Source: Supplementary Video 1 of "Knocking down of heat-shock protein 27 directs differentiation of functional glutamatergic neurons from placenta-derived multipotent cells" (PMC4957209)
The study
The authors work with human placenta-derived multipotent cells (PDMCs) in culture, treat them with IBMX, a chemical used to induce neuronal differentiation, and test what the small heat-shock protein HSP27 does in that process by raising or lowering its level.

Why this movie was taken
It compares live cells of two kinds after induction. Left panel, labelled shLuc: PDMCs infected with a lentivirus carrying a control shRNA against luciferase. Right panel, labelled shHSP27: PDMCs infected with a lentivirus carrying an shRNA that knocks down HSP27. Infected cells were selected with puromycin. The inducer in this study is 0.4 mM IBMX. The images are greyscale transmitted light, apparently phase contrast, with no fluorescent marker; live-cell time-lapse was done on a Zeiss LSM 5 PASCAL. No clock or scale bar is visible in the frames examined, and the frame interval, total duration and exact start relative to IBMX addition are not stated. Many frames in the file are repeats.

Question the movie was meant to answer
Does cell morphology change after induction, and do the timing and the number of cells that change differ between control and HSP27-knockdown cells?

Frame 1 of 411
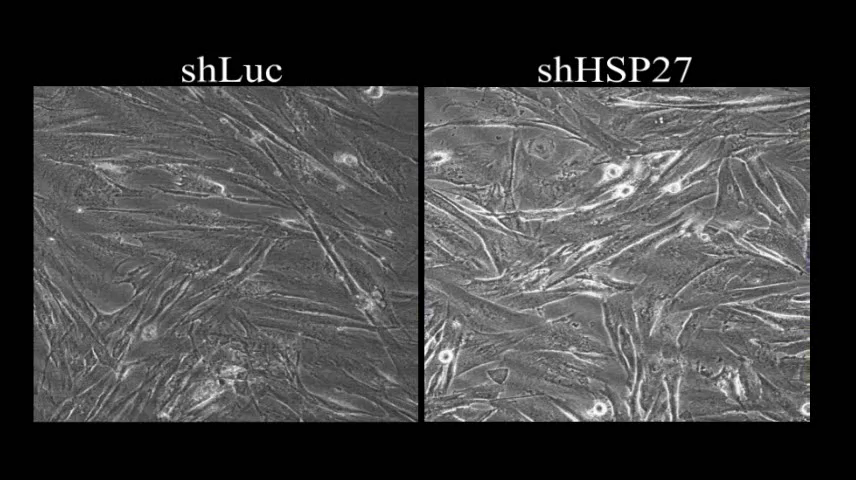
These placenta-derived multipotent cells are mesenchymal-type cells, and in both panels most are still in that state: long spindles and broad, thin sheets, pressed flat and aligned with their neighbours in a nearly confluent layer. Cells like these normally hold this shape through actin stress fibres pulling on focal adhesions. IBMX blocks phosphodiesterases, so cAMP should build up and activate PKA. In other cells this lowers RhoA-driven contractility and lets the body retract around thin processes, while CREB-dependent transcription can start a neuronal programme. Shape alone cannot separate these two effects.

HSP27 could act at several points, since in other systems it modulates actin assembly and restrains apoptotic caspases, including caspase-3. The knockdown asks whether its loss changes when, and in how many cells, the shape change occurs; the luciferase shRNA controls for infection and selection.

The layers do not start out identical. The HSP27-depleted culture already holds several compact, phase-bright cells, some with short tapered extensions, whereas the control has only a few. Being bright means these cells are thick and rounded; they may be early responders, dividing, loosely attached or dying. With the start relative to IBMX unknown, this is a baseline and not yet a knockdown effect.

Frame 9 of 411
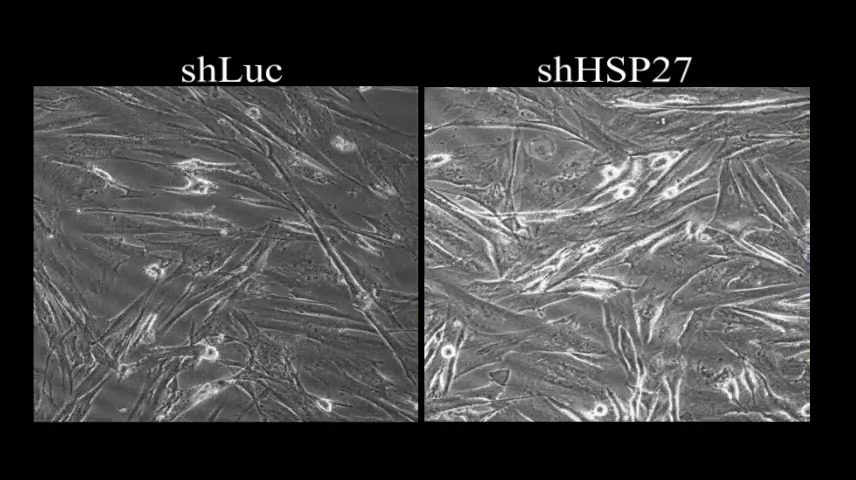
Scattered control cells are now pulling in their spread cytoplasm. In the upper part of the layer, flat cells have drawn up into thick, phase-bright bodies, one of them forked, with tapered arms still lying along the neighbouring spindles. Lower in the layer two more cells gather into smooth, compact bodies, one round and one a short spindle. Most of this shift came in the first step, and the new shapes then largely held. Because the cell bodies condense while the arms stay in line with the layer, the arms are probably what remains after retraction rather than newly grown neurites. This would fit cAMP/PKA weakening stress fibres and adhesions, though the movie shows neither. One compact cell in the middle of the layer has a lumpy outline and few processes, so it may instead be stressed or dying.

The HSP27-depleted cells change less. Its bright cells mostly persist, and a few central spindles narrow and thicken. Losing HSP27 therefore gives no clear burst of conversion here, and no head start: the first wave of retraction is at least as strong in the control, which narrows the knockdown's initial excess of compact cells.

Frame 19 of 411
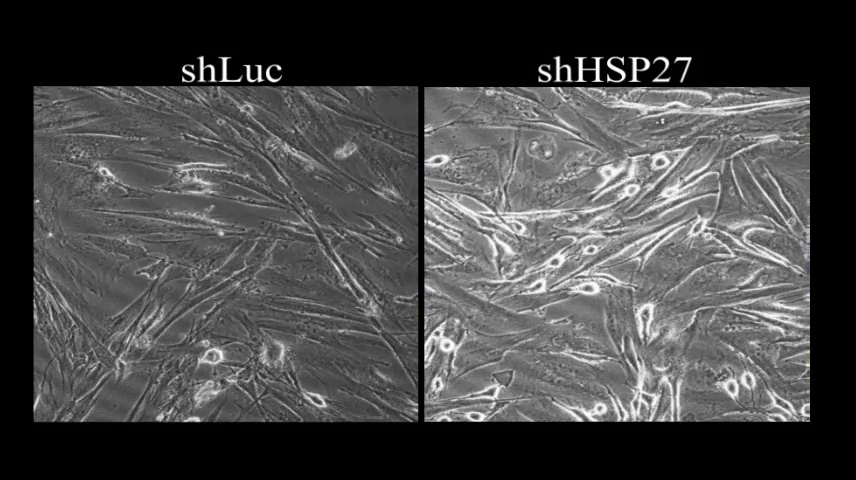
The HSP27-depleted cells are now retracting in larger numbers, and the two cultures begin to diverge. Through the middle and lower layer, flat spindles draw into compact, phase-bright bodies. A broad cell in the centre becomes a teardrop trailing a tapered tail, and another below it condenses over a few steps. To their upper right, a cell pulls into a small star whose arms still run along its neighbours. These arms again look like anchored remnants of a retracting cell rather than outgrowth. HSP27 normally helps stabilise actin, so its loss may let stress fibres yield sooner under cAMP/PKA signalling, but the movie cannot show that.

In the control, the forked cell loses its thick body and appears to flatten, and the lumpy central cell fades to a thin, irregular outline. The two compact cells lower in the layer keep their shape, and a ragged neighbour newly thickens beside them. Control retraction therefore splits early, reversing or fading in some cells and holding in others. None of this yet establishes neuronal identity.

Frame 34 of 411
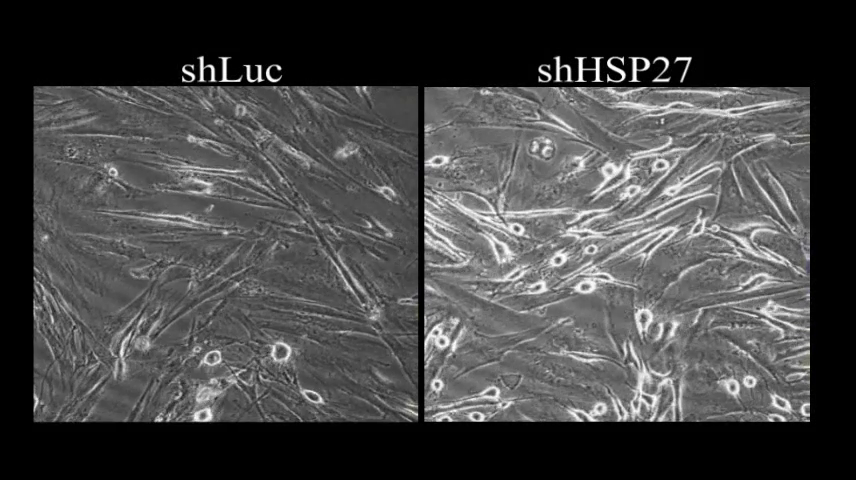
The HSP27-depleted layer keeps retracting, now more by cells narrowing and withdrawing their ends than by many new bodies appearing. The compact cells in the centre hold their shape, while spindles beside them draw into thin, phase-bright strips. One long, straight process thins and then pulls back at its far end late in the interval. The cell below centre becomes rounder, with small thick bodies now beside it. Arms that shorten rather than extend strengthen the retraction reading over neurite growth, probably through loss of adhesion and tension. Near the top, a faint rounded structure becomes a bright, lobed cluster, which could be blebbing and death or loosely attached cells.

The control layer stays mostly flat and spread. Its ragged lower cell completes rounding into a smooth, bright body without obvious processes, so it may be entering mitosis or detaching rather than converting. A few spindles nearby thicken. The divergence persists, but the unequal starting layers still limit attributing it to HSP27 loss.

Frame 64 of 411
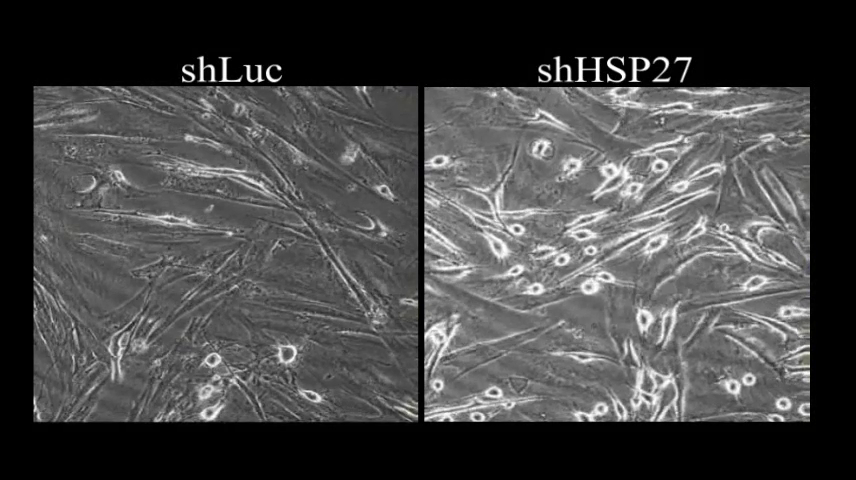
The HSP27-depleted cells move from narrowing to gathering their cytoplasm into compact bodies, widening the gap from the control. Right of centre, a spindle shortens stepwise into an oval with brief tapered ends, most quickly midway through the interval, and then holds that shape. A neighbour above it gathers into a bright body near one end of its strip late on. To the upper left, a cell resolves into a branched form with long, thin arms, the most neuron-like shape so far. Its arms follow earlier cell edges, so weakened contractility and adhesion probably still explain it better than outgrowth. Beside the teardrop cell, however, two short bodies become longer, thinner strips, so not every change is shortening. The lobed cluster near the top does not break up: its lobes merge stepwise into one bright oval with a single rounded lobe left beside it, and a granular streak next to it condenses into a spiky bright body. Merging favours a living cell contracting out of a lobed state over death, though poor attachment remains possible.

Most control cells remain spread. Their rounded lower cell has not visibly divided and now bears short spikes, probably retraction fibres, making mitosis less certain than retraction or detachment. A few neighbours condense, so the control responds too, but sparsely.

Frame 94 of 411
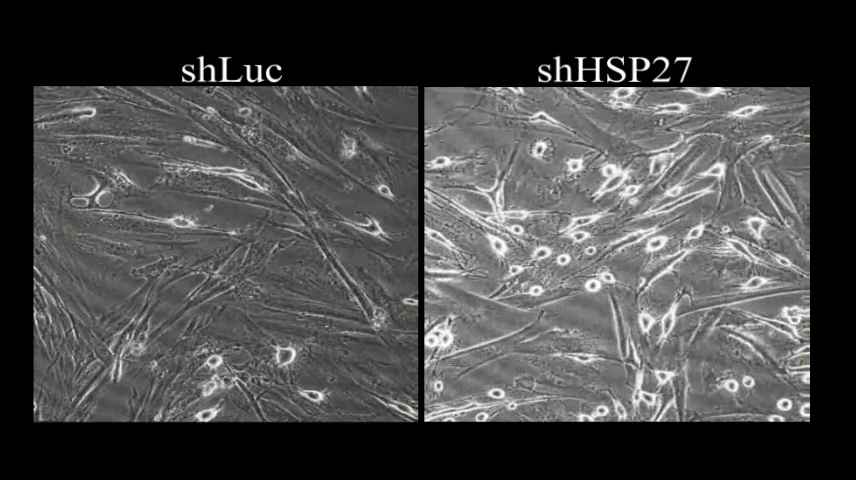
HSP27-depleted cells still dominate the retraction, but at least one now also protrudes. At the right of the layer, an arched cell collapses into a compact triangular body in a quick step midway through the interval and then holds, while a nearby spindle shortens more gradually into a small oval. Such abrupt collapse suggests adhesions giving way under remaining tension, though neither is visible. Beside the teardrop-like body lower down, a strip-shaped cell gathers its soma and sends a process upward with a frilled, later hooked tip. That is the best evidence so far for active actin-driven extension, so remnant arms cannot explain every process; it could still be ordinary migratory ruffling. One round cell near the top becomes angular and partly re-spreads, so rounding is not always terminal.

Control cells remain mostly flat, but a mid-layer spindle condenses into an oval with long tails and a crescent cell at right becomes forked. At left, three smooth, rounded lobes swell one after another and leave the cytoplasm between them as a thin Y; they could be thin lamellae, blebs or large vacuoles. The lower-left thick cell flattens, so the control response remains sparse and partly reversible.

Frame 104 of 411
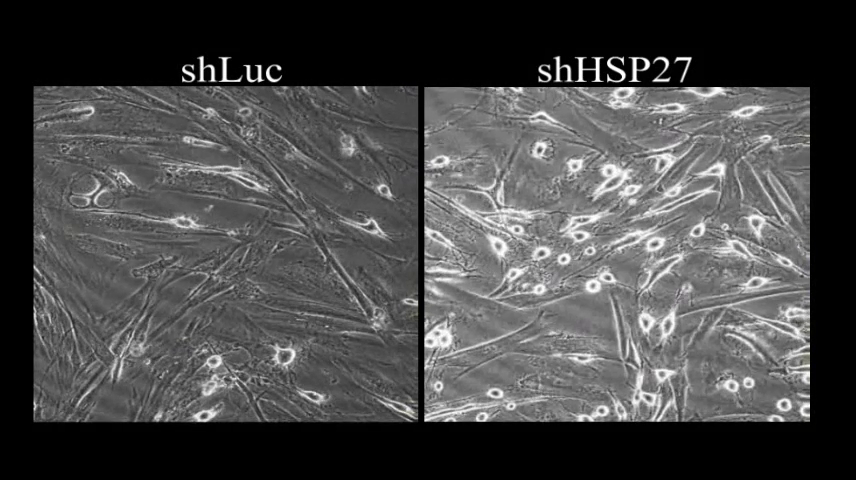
The HSP27-depleted cells are remodelling their edges more than adding compact bodies, and the strongest candidate neurite does not last. The process with the hooked tip loses its hook in the first step: the tip gathers into a small knob and the shaft behind it thins and fades, while the soma stays in place. That weakens my case for sustained outgrowth and fits a transient protrusion, probably losing actin support or adhesion at its end. Just above it, a strip-shaped cell widens and opens a thin, looped margin on one side, so some retracted cells still spread or ruffle. A broad cell near the top draws into a sharper, triangular body.

Control cells stay mostly flat. The forked cell at right fills in its fork, and the mid-layer oval becomes more irregular. The three lobes around the Y-shaped cell at left stop multiplying; one widens slightly and a continuous outer edge now encloses all of them, so they probably belong to a single swollen or thinly spread cell. The difference between cultures persists but barely widens, and neither shows stable neurite growth here.

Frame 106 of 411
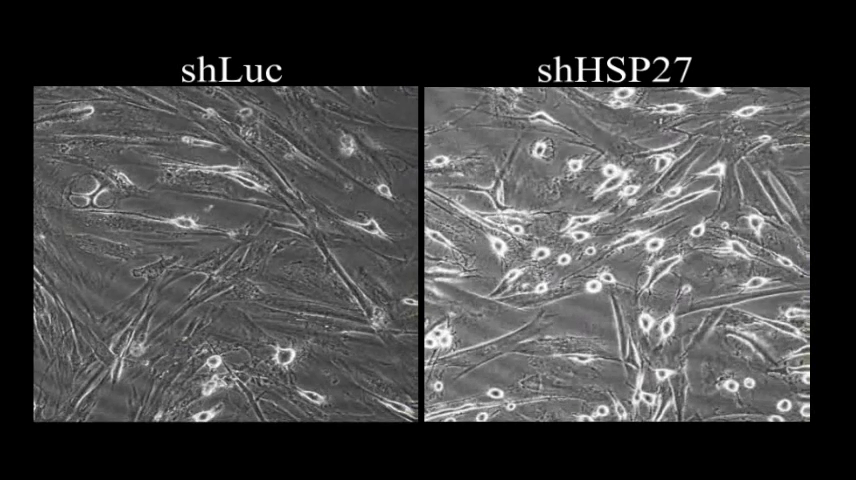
Both cultures essentially hold their state over this short step, and what moves is the edges of cells that have already retracted. No flat spindle in either layer clearly converts to a compact body, so the HSP27-depleted culture keeps its larger number of such cells without adding to its lead.

Among the HSP27-depleted cells, the strip-shaped cell in the centre reshapes the thin, looped margin along its side while its body stays put. The knob left by the former hooked process tightens into a smaller, rounder bead and does not re-extend, which supports a failed protrusion over a growing neurite. Local actin turnover and shifting adhesion could produce both changes, though neither is visible here.

In the control, the thin lobes between the arms of the Y-shaped cell persist nearly unchanged. Blebs in other cells usually swell and retract quickly, so this slightly favours stable lamellae, but without a known frame interval that remains a guess.

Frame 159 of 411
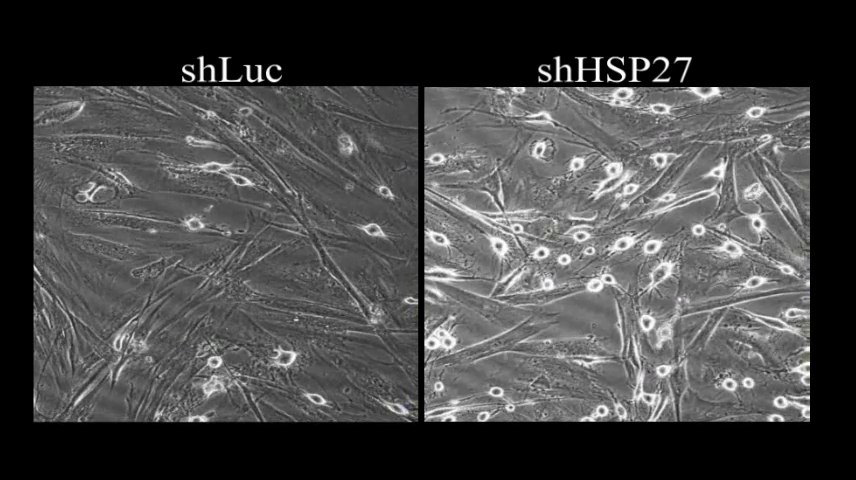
Retraction now ends in different fates among the HSP27-depleted cells. The cell that sent up the hooked process briefly re-forms a crooked tip, then its bright soma abruptly collapses into a dim, ragged remnant, with small fragments along the former shaft. This looks like death, so my "failed protrusion" may have belonged to a failing cell rather than an ordinary one. HSP27 restrains caspases in other systems, but one cell cannot show that its loss caused this.

Nearby, the central strip-shaped cell shortens steadily into a spiky oval fringed by fine strands, probably retraction fibres. A star-shaped cell at right keeps its compact soma while pushing out thin, rounded lobes, either lamellae or blebs. A granular bright body appears late near the right-hand spindles, perhaps dying or drifting in.

Control cells also retract further: the mid-layer oval becomes a small star, the right-hand forked cell condenses, and the Y-shaped cell draws in its arms and lobes. The control is therefore still responding, but in fewer cells.

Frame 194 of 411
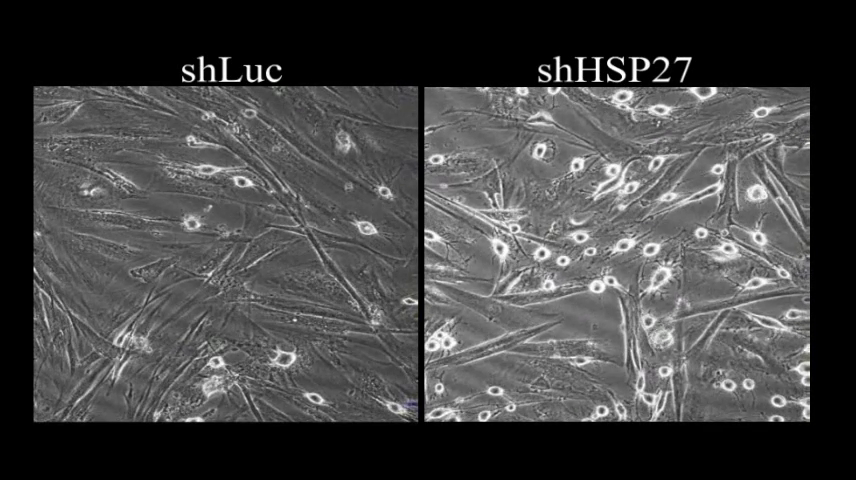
The HSP27-depleted cells now mostly change within the retracted state, and their fates diverge further. The star-shaped cell at right draws in its rounded lobes and is left with thin, branched processes around a compact soma. These could be remnants of a retreating margin, so the neuron-like outline again need not mean outgrowth. The spiky oval keeps its fringe of fine strands, while a bright, fan-shaped skirt appears late beside a compact cell between these two. It may be that cell's own renewed spreading or the lifting edge of the flat cell beneath it.

The bright cell beside the ragged remnant abruptly shrinks and dims in one step, then regains a smooth rim before the end of the interval, so it has rounded up smaller and has not clearly died. The remnant itself gathers into a granular, rounded mass. The granular body near the right-hand spindles rounds up, then turns lumpy; death is likely there but unmarked. At upper left, the earlier branched, neuron-like cell thins to short bright pieces, so that shape was not stable either.

In the control, the Y-shaped cell collapses into a small, faint, lumpy patch, so loss after retraction is not unique to HSP27 depletion. The mid-layer star rounds up, while most cells stay spread.

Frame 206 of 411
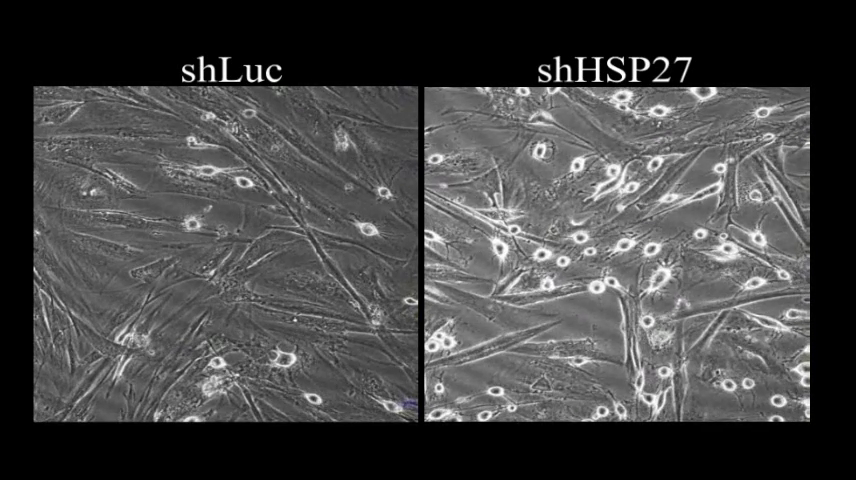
Death is now the clearest event among the already-retracted HSP27-depleted cells, which add no clear new compact bodies, though it affects only one or two cells. The lumpy body beside the right-hand spindles swells slightly, then abruptly loses its bright rim midway through the interval, leaving a small, dim ring in a halo of granules that thins soon after. Lumpiness followed by sudden loss of phase brightness suggests blebbing and then membrane rupture, as in secondary necrosis, though no death marker confirms it. The granular mass left by the hooked-process cell also loses its bright rim and becomes a dull cluster, supporting death over recovery. Most other compact cells hold their rims, the spiky oval keeps its fringe and the neighbouring cell its skirt, so the loss is selective.

In the control, the collapsed Y-shaped cell fades further. The lumpy body at upper right has been granular from the start and only narrows a little, so it is not a new loss. Decline after retraction is still not specific to HSP27 loss, and bright-cell counts may mix converting with dying cells.

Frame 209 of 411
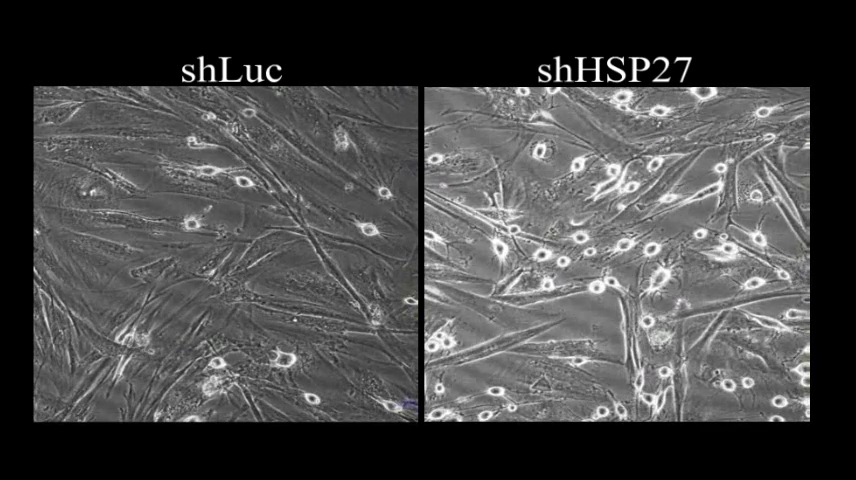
Neither culture visibly changes state over this very short step. No flat spindle clearly retracts and no compact cell clearly re-spreads or newly collapses, so the HSP27-depleted culture keeps its larger number of compact cells without adding to it.

Among those cells, the small dim ring by the right-hand spindles stays in place with sparse granules around it and does not regain its bright rim. That fits a dead remnant better than a cell briefly flattening, though the step is too short to rule out recovery. The spiky oval keeps its fringe of fine strands, and its neighbour keeps its thin skirt with only slight reshaping at the edge, so both cells are probably still attached. Control cells also hold, mostly spread, with the same few compact bodies. The stillness adds no new evidence for neurite growth or for an effect of HSP27 loss.

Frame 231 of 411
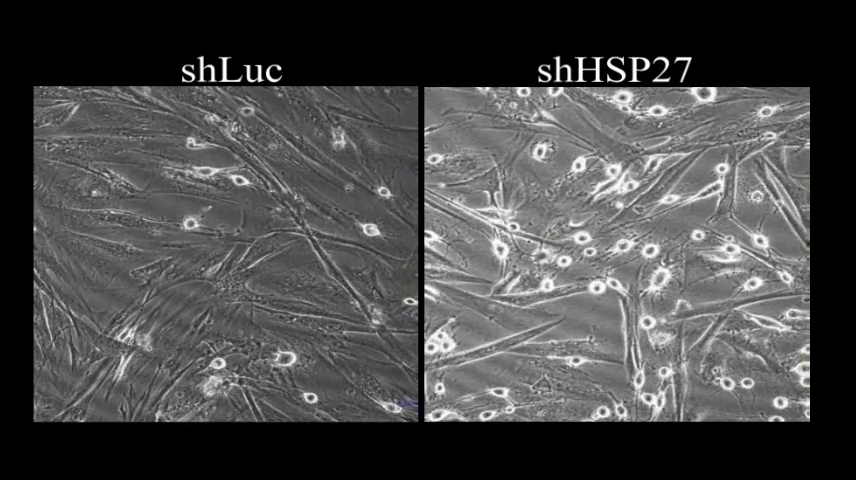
The HSP27-depleted cells are still reshaping after retraction, and one more flat cell begins to gather. Beside the spiky oval's neighbour, the bright skirt does not draw in: its outer edge stays and separates from the compact soma, while a second edge sharpens opposite it along the flat cell beneath. The two edges face each other across that flat cell, so the skirt was probably at least partly its margin, now thickening as it withdraws. The star-shaped cell keeps its soma while its forked arm simplifies into a straighter strand reaching the neighbouring spindle; a strand that stays anchored there fits tension on an old contact at least as well as growth. In the upper layer, a compact oval narrows into a slanted strip, so some rounded cells still elongate.

One bright cell left of centre loses its halo over the last steps, either flattening or beginning to die. The dim ring has not recovered, strengthening the death reading.

Control cells stay mostly spread; the lower spiky cell loses much of its fringe and rounds further, while the Y-shaped cell's remnant fades.

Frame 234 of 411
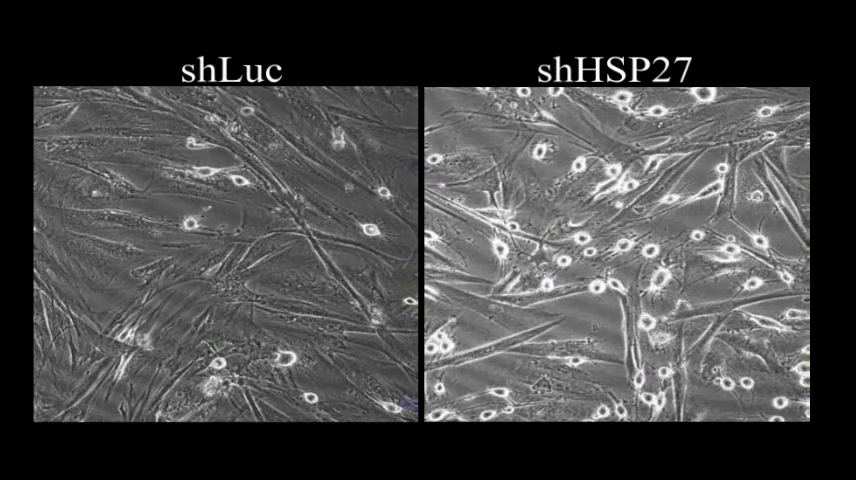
One already-retracted HSP27-depleted cell accounts for most of the change here. The bright cell left of centre that had just lost its halo now loses most of its remaining phase brightness in a single step. It becomes a thin, dark, star-shaped body, with fine branched arms still joined to the long strand above and a curved margin stretched between them. The arms stay in place and no granules scatter, so flattening back onto the substrate through renewed adhesion now looks somewhat likelier than death. A ruptured cell could also leave a thin, phase-dark ghost, so only later movement or re-thickening would settle it. Its branched outline appeared as the body thinned, so it is not evidence of neurite growth.

Lower down, the rounded body above the ragged remnant becomes slightly larger and more angular, perhaps tugging on remaining attachments. The other compact cells hold, and the control layer stays mostly spread, so the difference between cultures does not visibly change.

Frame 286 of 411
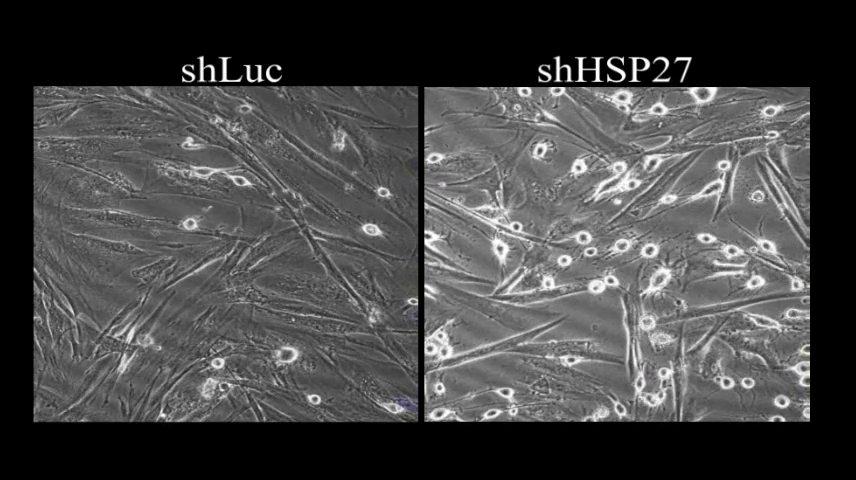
Detachment of old contacts and further deterioration now run side by side in the HSP27-depleted culture. At right, the broad foot of a spindle narrows stepwise and pulls away from the star-shaped cell's arm, which stays behind as a thin strand. That supports my view that the strand was an old contact under tension rather than a growing neurite. Near the lower edge, one of two touching compact cells turns ragged early, and a smooth, ring-shaped cell becomes a dull, lobed mass in the last step; blebbing and membrane failure would explain both. The rounded body above the ragged remnant instead gains a thin, balloon-like ring early on that later fades, while its own rim stays bright. That fits one large bleb swelling and collapsing, so this cell is stressed but not clearly lost.

Retraction also continues: the flat cell below the star-shaped cell gathers its margins stepwise into a narrow, bright-edged strip, probably as adhesion weakens. The thin cell left of centre loses its star outline in the first step and stays as a flat, dark patch without fragments while its curved margin shrinks, so flattening and an emptied remnant both remain possible.

Control spindles in the middle and lower layer narrow modestly, but most cells remain attached and elongated.

